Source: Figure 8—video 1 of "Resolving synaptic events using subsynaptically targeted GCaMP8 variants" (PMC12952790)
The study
The authors build GCaMP8-based calcium sensors targeted to different compartments of the Drosophila larval neuromuscular junction, and test their speed and sensitivity against older sensors, a synthetic dye and electrophysiology.

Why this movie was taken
It is an example recording with SynapGCaMP8m, made in the muscle and held near the postsynaptic glutamate receptors by a Shaker PDZ motif (green, brighter when calcium rises). Calcium can enter the muscle there when a vesicle of transmitter opens the receptors. In the paper's postsynaptic imaging, dissected third-instar larvae are filmed in 1.8 mM calcium saline without nerve stimulation. One panel; yellow outlines mark the regions under two motor inputs, labelled Ib and Is. Scale bar 10 µm. No clock is printed. The paper's postsynaptic recordings run at about 100 (widefield) or 115 (confocal) frames per second; which was used here, the muscle, the exact genotype and the playback speed are not stated.

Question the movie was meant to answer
Without stimulation, does postsynaptic calcium change at the Ib and Is inputs, and if so where, when and how much?

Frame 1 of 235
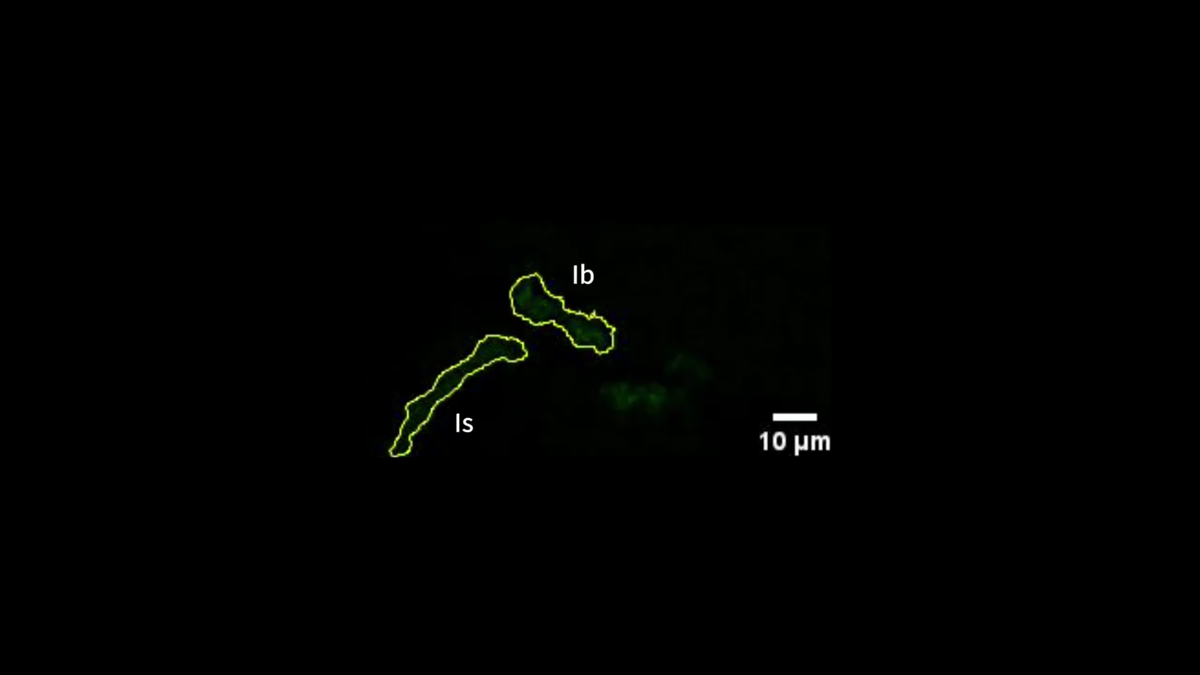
The muscle is at rest under both inputs, its postsynaptic calcium low. Two glutamatergic motor neurons normally share a larval muscle: the tonic Ib neuron, with large boutons, and the phasic Is neuron, with smaller ones. Each bouton sits in folded muscle membrane, the subsynaptic reticulum, where the scaffold Dlg is known to bind PDZ-ligand tails like Shaker's. That probably holds SynapGCaMP8m here, close to the glutamate receptors.

When a vesicle fuses at an active zone, glutamate opens the receptors facing it and sodium and calcium enter the muscle. The sensor should then brighten locally and fade as calcium is buffered, diffuses and is removed. Without nerve stimulation, such events would most likely be spontaneous single-vesicle releases, so the recording asks where and how often each input releases, and how much calcium enters per event.

In this frame SynapGCaMP8m is faint throughout both outlined regions, with no focal peak that would mark a release. The Ib postsynapse is slightly brighter than Is, plausibly because its thicker reticulum holds more sensor; one frame cannot separate sensor amount from resting calcium or focus. Another dim patch, outside the outlines, is probably more postsynaptic membrane of the same muscle, its input unidentified.

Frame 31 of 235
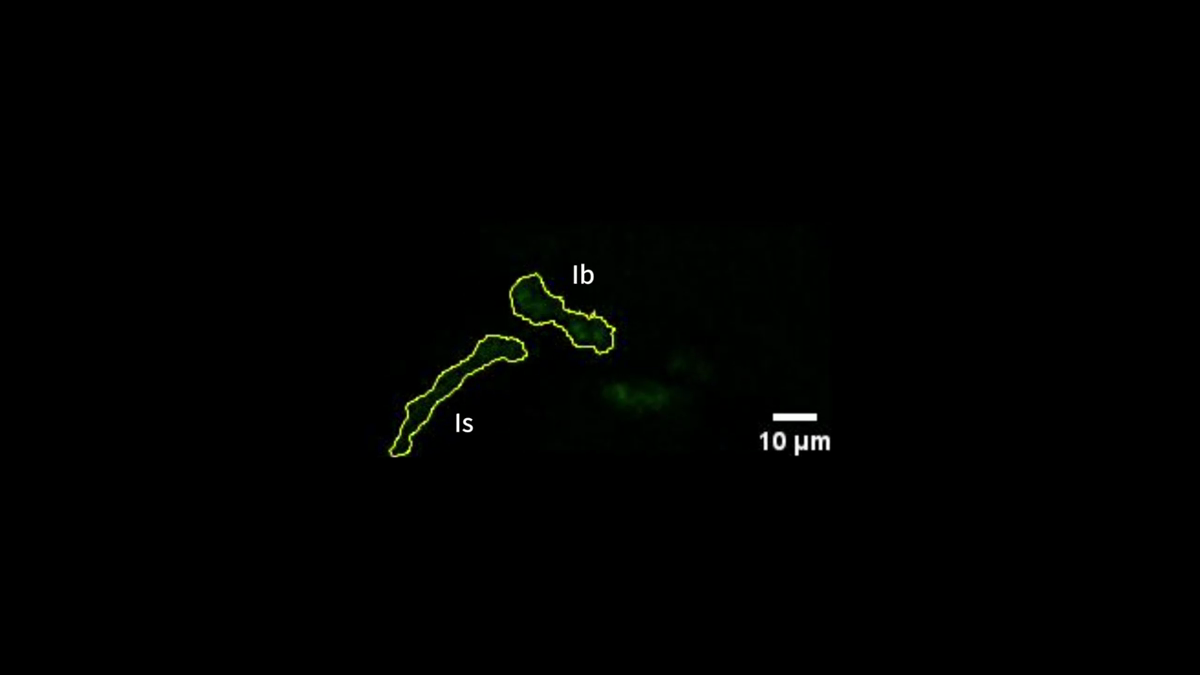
The muscle already takes up calcium under both inputs in this first stretch, at small separate points. In the Ib lobe nearer the unoutlined patch, SynapGCaMP8m brightens at frame 13, peaks at 14 over about 4 µm and is near baseline by 18. The middle of the Is strip lights up at 14 over 3–4 µm and fades over the next few frames. At 19–20 a weaker, smaller spot appears at the tapered tip of Is and is nearly gone by 24. The rest of each input keeps only its faint mottling, probably photon noise.

A fast local rise and slower fall are what one vesicle should produce: glutamate opens the receptors facing one active zone, calcium enters briefly, then is buffered, diffuses and is removed. An impulse in either neuron would be expected to recruit many sites together. The Ib and Is onsets, one frame apart, may simply overlap by chance. By frame 31 both inputs are back at rest, so the steady Ib–Is difference reflects sensor amount, focus or resting calcium, not these brief events.

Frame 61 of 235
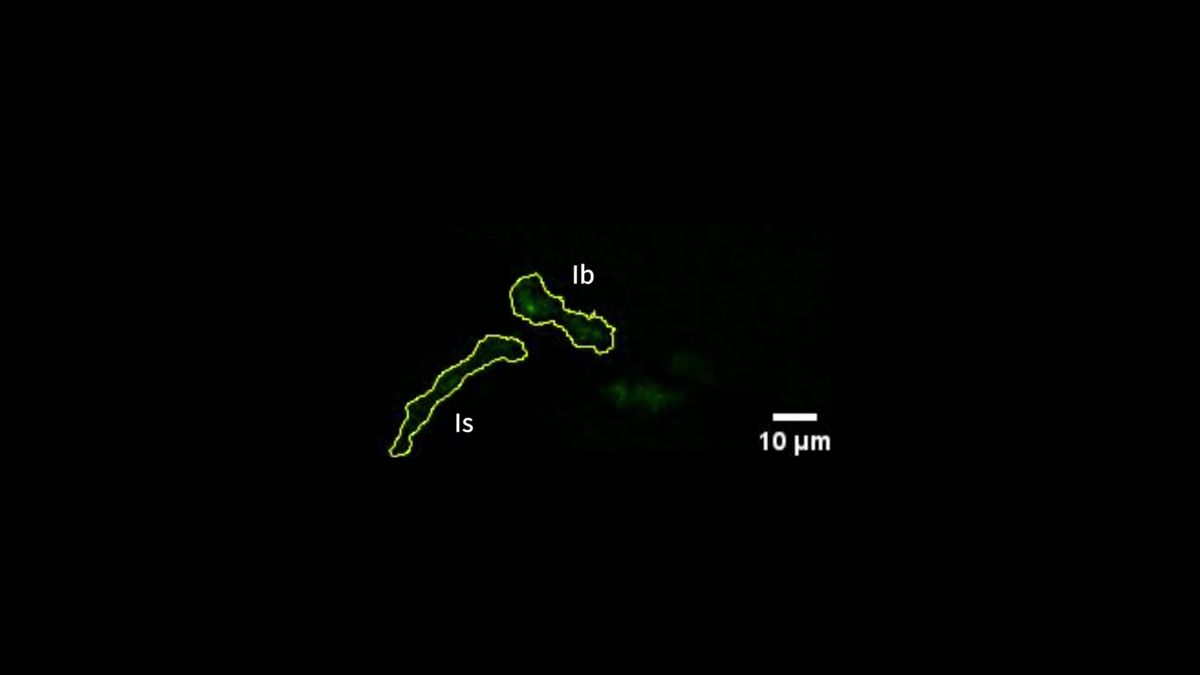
Calcium enters the muscle at a series of separate sites, first outside the outlines, then under Is and finally under Ib. In the small dim patch beyond the main unoutlined postsynapse, SynapGCaMP8m brightens weakly at the same spot at frames 34 and 39. The Is swelling near its tapered end flashes strongly at 52 and falls most of the way within one frame. The middle of Is then brightens at 58 over nearly 5 µm and takes several frames to fade; only a trace remains at 61. At that moment a spot about 3 µm across appears in the Ib lobe farther from the unoutlined patch, while the nearer lobe stays at baseline.

Each rise stays within a few micrometres and neighbouring membrane does not follow, so single-vesicle releases at independent active zones are the simplest cause. Is has now been active at its tip, swelling and middle, so several of its active zones release at rest. The Ib spot has only just appeared, so its decay is still to be seen.

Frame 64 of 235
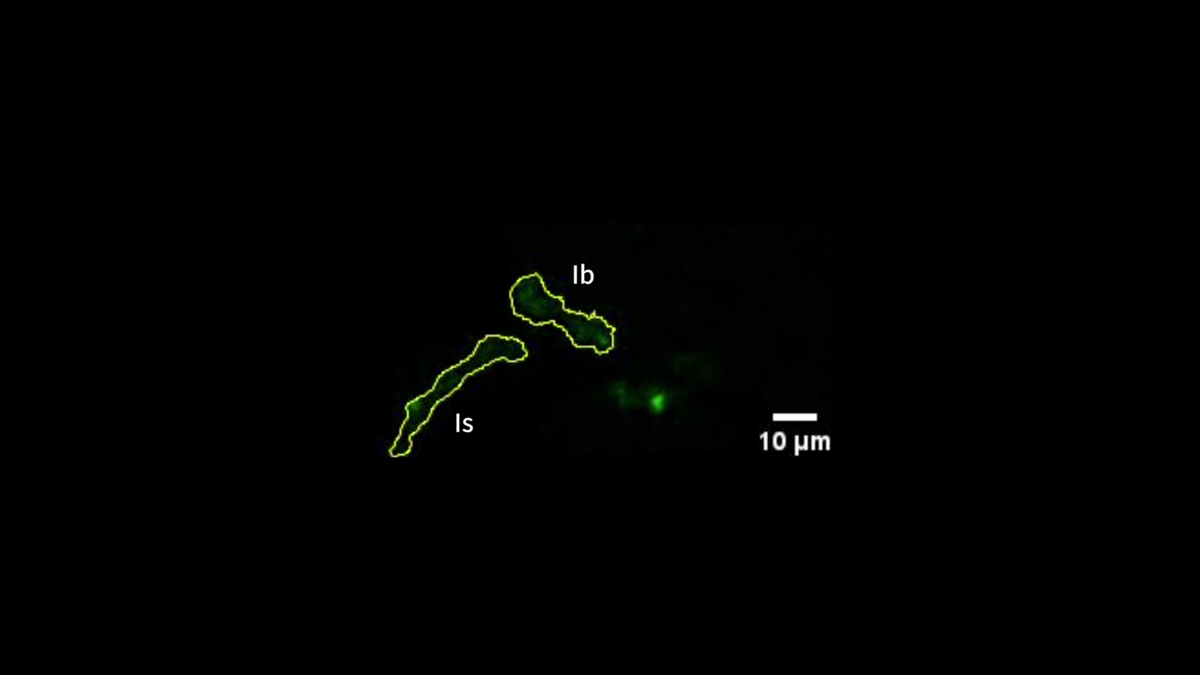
The muscle takes up calcium at separate points, one after another, as expected if single vesicles fuse independently. In the Ib lobe nearer the unoutlined postsynapse, SynapGCaMP8m lights up near the lobe's end within one frame, stays bright for a second, and is mostly dim by the third. The spot in the farther Ib lobe fades in place over the same frames, so it too now reads as a brief release.

The strongest event then appears in the unoutlined postsynapse. Calcium jumps within one frame in a spot about 3 µm across, while the membrane beside it stays dim. Its input is unidentified, so it cannot be credited to Ib or Is. In the same frame the upper part of the Is swelling begins to brighten, clearly above its flicker. The staggered timing of most sites argues against a nerve impulse or a muscle-wide calcium rise; one shared onset can be chance.

At about 100 frames per second, the Ib fade would take only 10–20 ms, surprisingly fast for GCaMP8m, so the movie may skip frames or run at a slower rate.

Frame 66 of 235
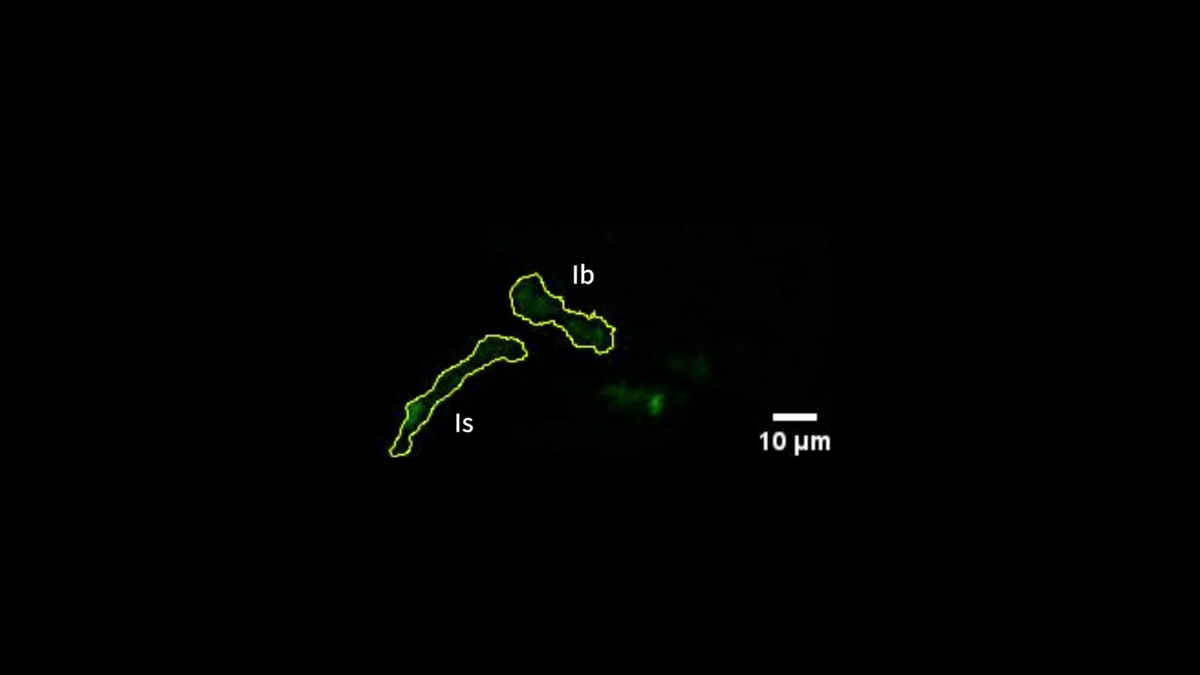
Calcium is now being cleared at the strong site in the unoutlined postsynapse while it peaks under the Is input. At the strong site, SynapGCaMP8m dims over two frames to under half its peak but stays above the membrane around it. A one-frame rise and slower fall fit a brief receptor opening: influx stops once the receptors close, and the signal then declines as calcium is buffered, diffuses away or is pumped out and the sensor releases it. The dim membrane beside it changes texture, but too little to show calcium spreading.

In the Is swelling, the upper part brightens first and the part nearer the tip jumps one frame later, at 65; the whole swelling is still bright at 66 while the rest of the strip stays dim. This is its second event, after the one at 52. The two-step rise could mean two active zones a few micrometres apart releasing in quick succession, or calcium spreading within the swelling. The spot in the nearer Ib lobe is now almost back to baseline. The sites still peak at different times, favouring independent spontaneous releases.

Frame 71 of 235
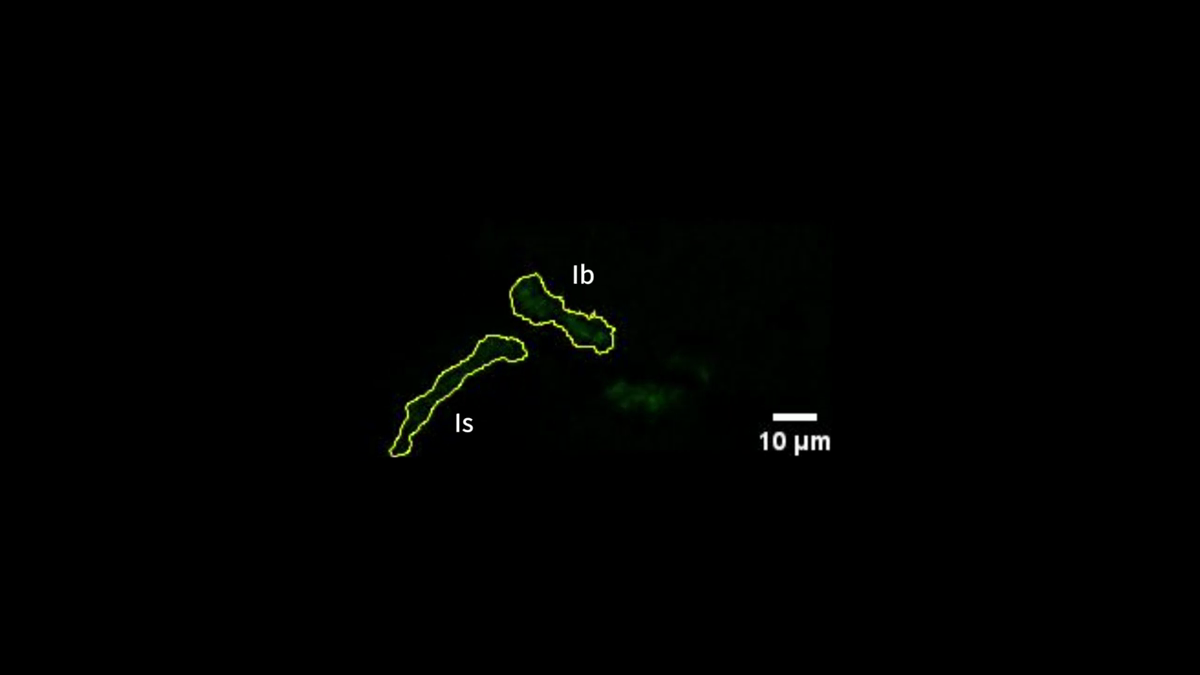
The muscle clears calcium at both active sites and returns to near rest, with no convincing new release. Under Is, the swelling near the tapered end loses most of its SynapGCaMP8m signal between frames 66 and 67, shows a dim residue for the next few frames and is at baseline by about 71. The strong site in the unoutlined postsynapse halves over the same step and also blends into its surroundings by about 71. The rest of the Is strip never brightens in turn, so calcium was probably buffered or removed locally rather than travelling along the muscle. Having risen and fallen in one place, the Is event fits a spontaneous release.

Although the unoutlined site reached a higher peak, the two fade at much the same relative pace. A larger load is therefore not visibly slower to clear, as expected if local buffering and removal are not overwhelmed. The steep first drop is fast for a calcium sensor and again suggests skipped frames or slower sampling. A speck in the nearer Ib lobe at 69 lasts one frame and is too weak to count.

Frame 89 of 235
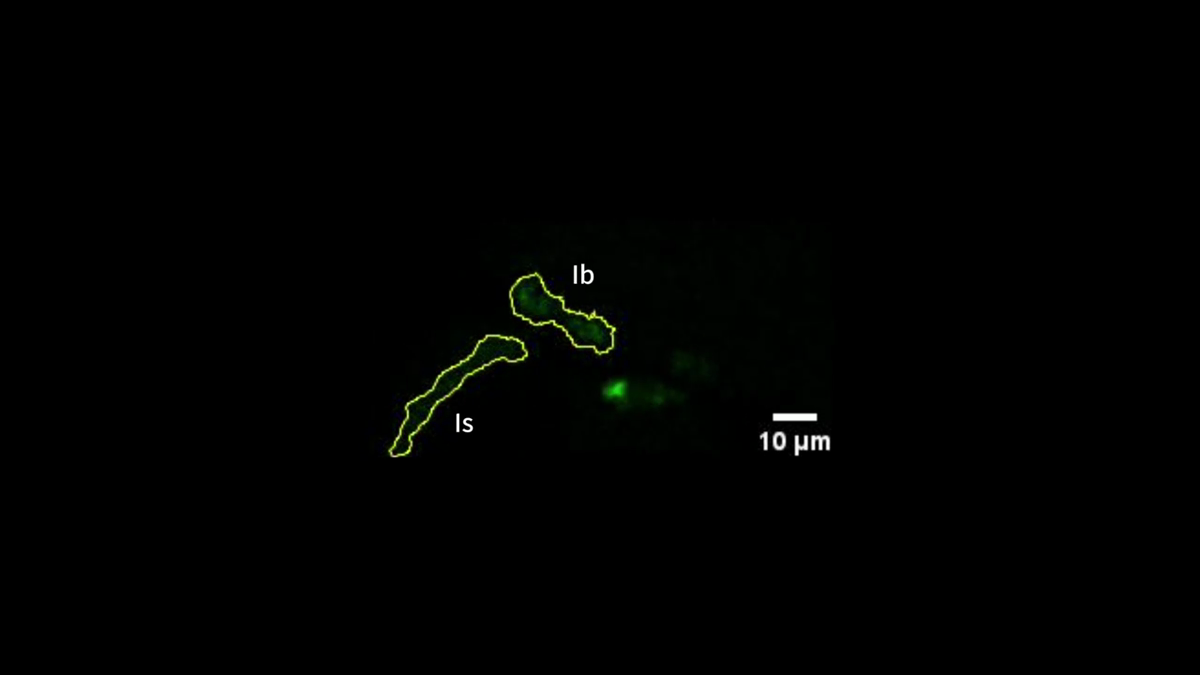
Calcium enters the muscle at three separate places in turn, as expected if vesicles fuse independently. The unoutlined postsynapse acts first: a spot about 3 µm across brightens near its Ib-facing end at frames 75–76 and fades by about 79. After a quiet gap, the nearer Ib lobe releases. SynapGCaMP8m starts to rise at 85, is strong by 86 over 3–4 µm and is almost gone three frames after that. Confined to part of one lobe, this is the clearest Ib event so far.

As that site recovers, calcium surges at the very end of the unoutlined postsynapse closest to Ib, over 3–4 µm and about 3 µm from the spot active at 76, while the rest of that patch stays dim. The stronger signal could mean more calcium per vesicle, near-simultaneous fusion of several vesicles, more sensor or better focus. Spread from Ib is unlikely because the other Ib lobe did not brighten, but the gap holds too little sensor to show calcium crossing it. Is stays at rest throughout. The rapid Ib fade again suggests sampling slower than 100 frames per second.

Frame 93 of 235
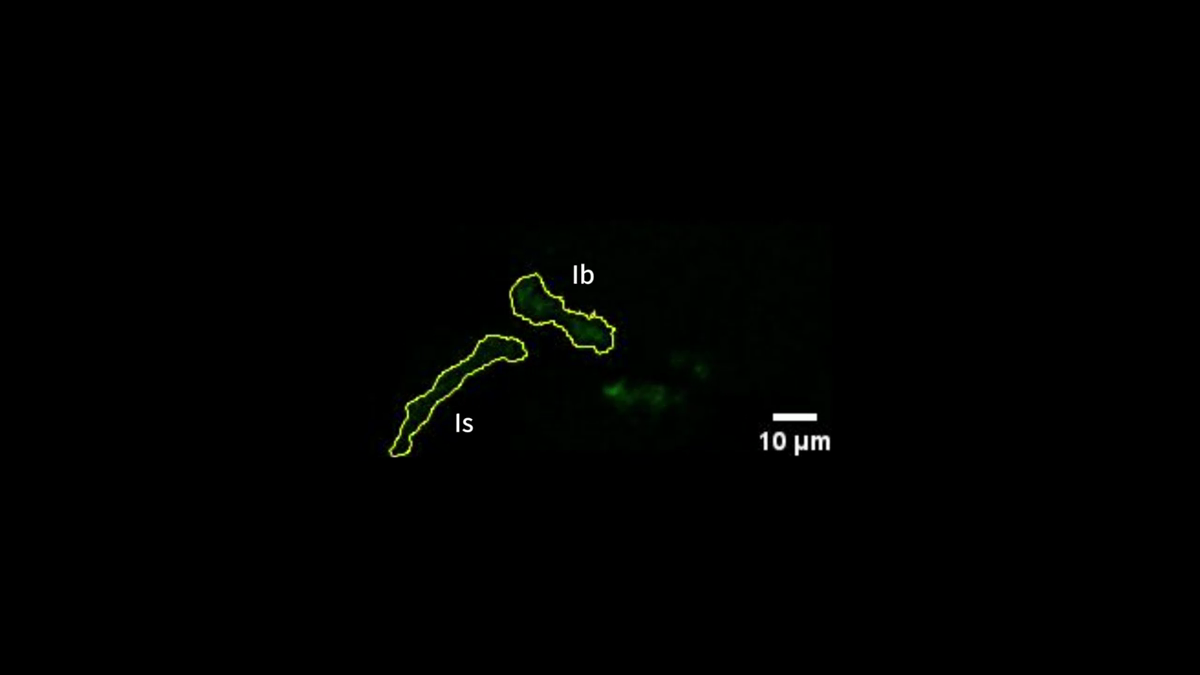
The muscle takes in slightly more calcium at the end of the unoutlined postsynapse closest to Ib, then clears the large load. SynapGCaMP8m rises further at frame 90, its brightest point, falls to about half in the next frame, then fades more slowly and remains above its surroundings. Influx has probably ended by 91. Buffering and diffusion could explain the fast drop, with slower removal and calcium leaving the sensor giving the tail, though a few frames cannot separate these steps. The spot keeps its place and outline as it dims, as expected if the sensor is anchored and calcium stays mostly local.

The adjoining membrane of the same patch becomes slightly more mottled as the site fades, but no brighter than the earlier flicker, so spread beyond a few micrometres is not shown. A speck in the separate dim patch beyond it appears only in the last frame, so I leave it uncalled. Ib and Is stay at rest, so this strong local rise does not detectably reach either input.

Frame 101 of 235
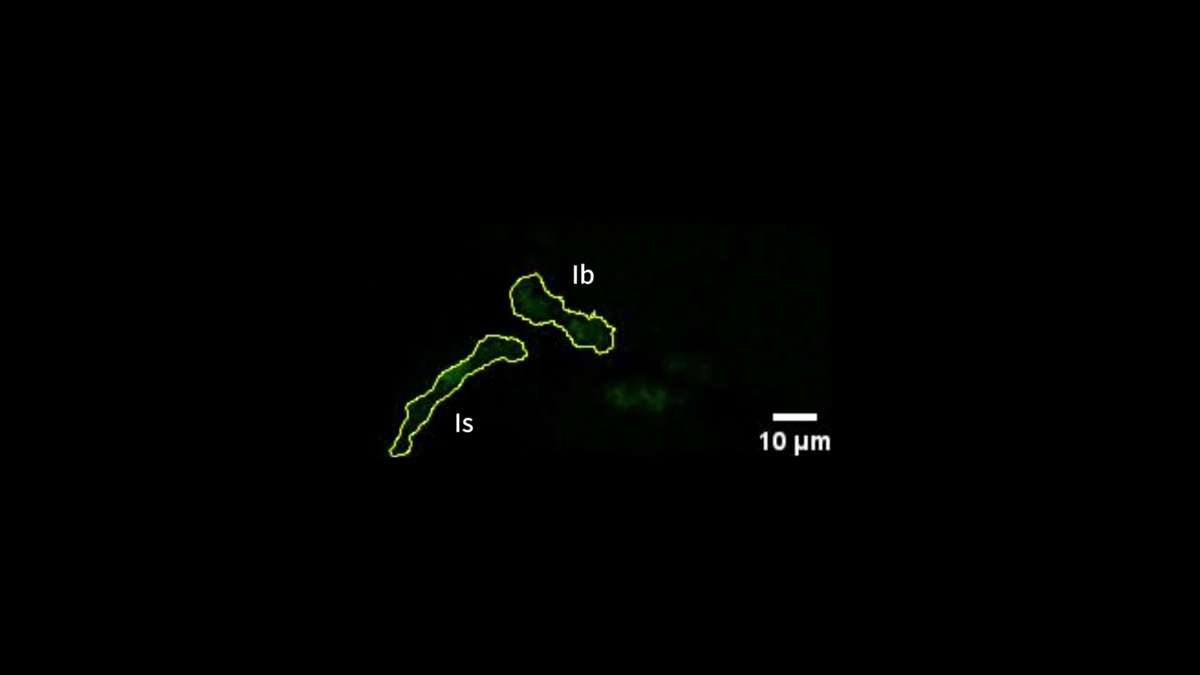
The muscle takes in calcium again in the middle of Is, where it also entered at frames 14 and 58, so this stretch releases repeatedly. The middle of the strip is still dim at 98 and 99, but by 100 SynapGCaMP8m has brightened there over about 5 by 3 µm. One frame later the signal is weaker and more spread out along the strip, while the broad end and tapered tail stay near rest. This fits a brief receptor opening followed by local buffering and diffusion, most simply one spontaneous vesicle fusion, though several close together would look alike.

Just before, at 98–99, a spot about 3 µm across lights up at the edge of the nearer Ib lobe and is almost gone by 100. It is about as bright as the Is event, so it is an equally good candidate release. The two inputs act at slightly different moments, against a shared nerve impulse.

The unoutlined postsynapse finishes clearing its large load, its Ib-facing end blending into the resting patch. The speck beyond it faded within a frame and remains uncalled.

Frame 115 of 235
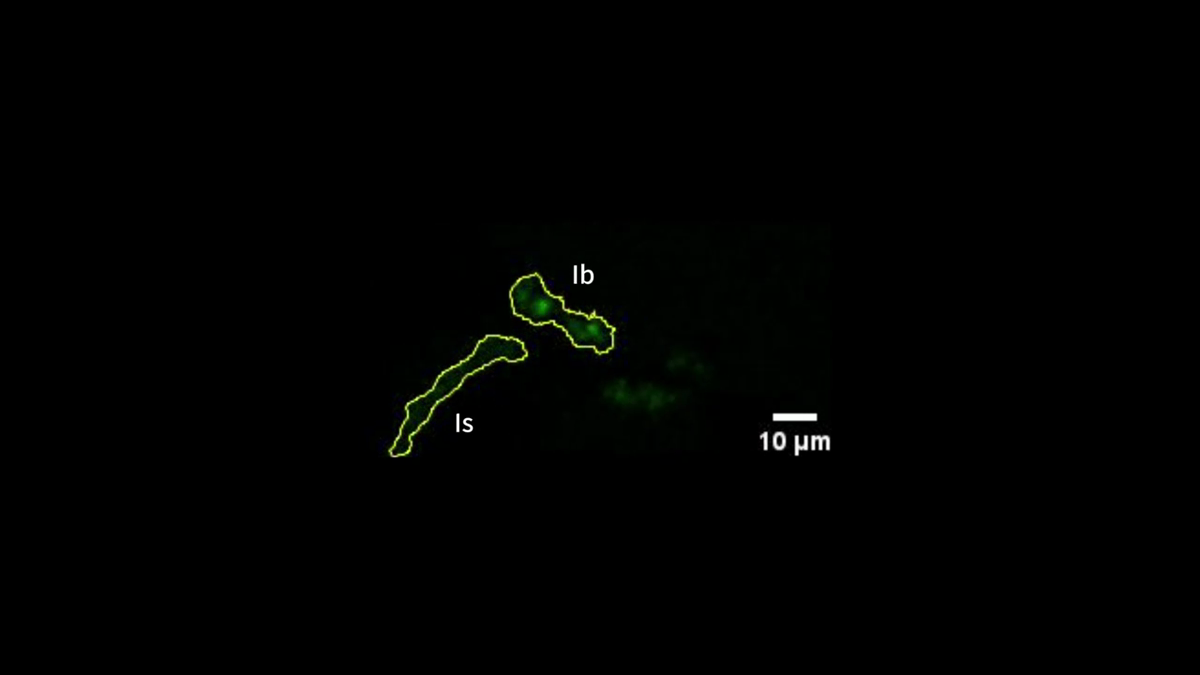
The Ib input releases repeatedly here, and its two lobes act separately. In the nearer lobe, SynapGCaMP8m brightens close to the end at frame 102 and is near baseline by 106. By 113 a second spot appears about 2 µm further in, peaks at 114 and persists to 115, dimmer. The offset suggests a different active zone of the same bouton: in other work neighbouring zones at these junctions lie 0.4–1.4 µm apart [PMC9846329].

Calcium then enters the farther lobe strongly at 115, in a spot about 3 µm across that was absent at 114. The neck between the lobes stays dim, so calcium probably did not travel across. The two signals overlap but start at different times, which fits two independent vesicle fusions that happen to fall close together better than a nerve impulse.

Between the Ib events, the Is swelling near its tapered end brightens abruptly at 107, stays bright at 108 and fades over about four frames. It is as strong as the event there at 65, so this is a clear further release from the swelling. Ib gives more events than Is over this interval, but the sample is too small for comparing rates.

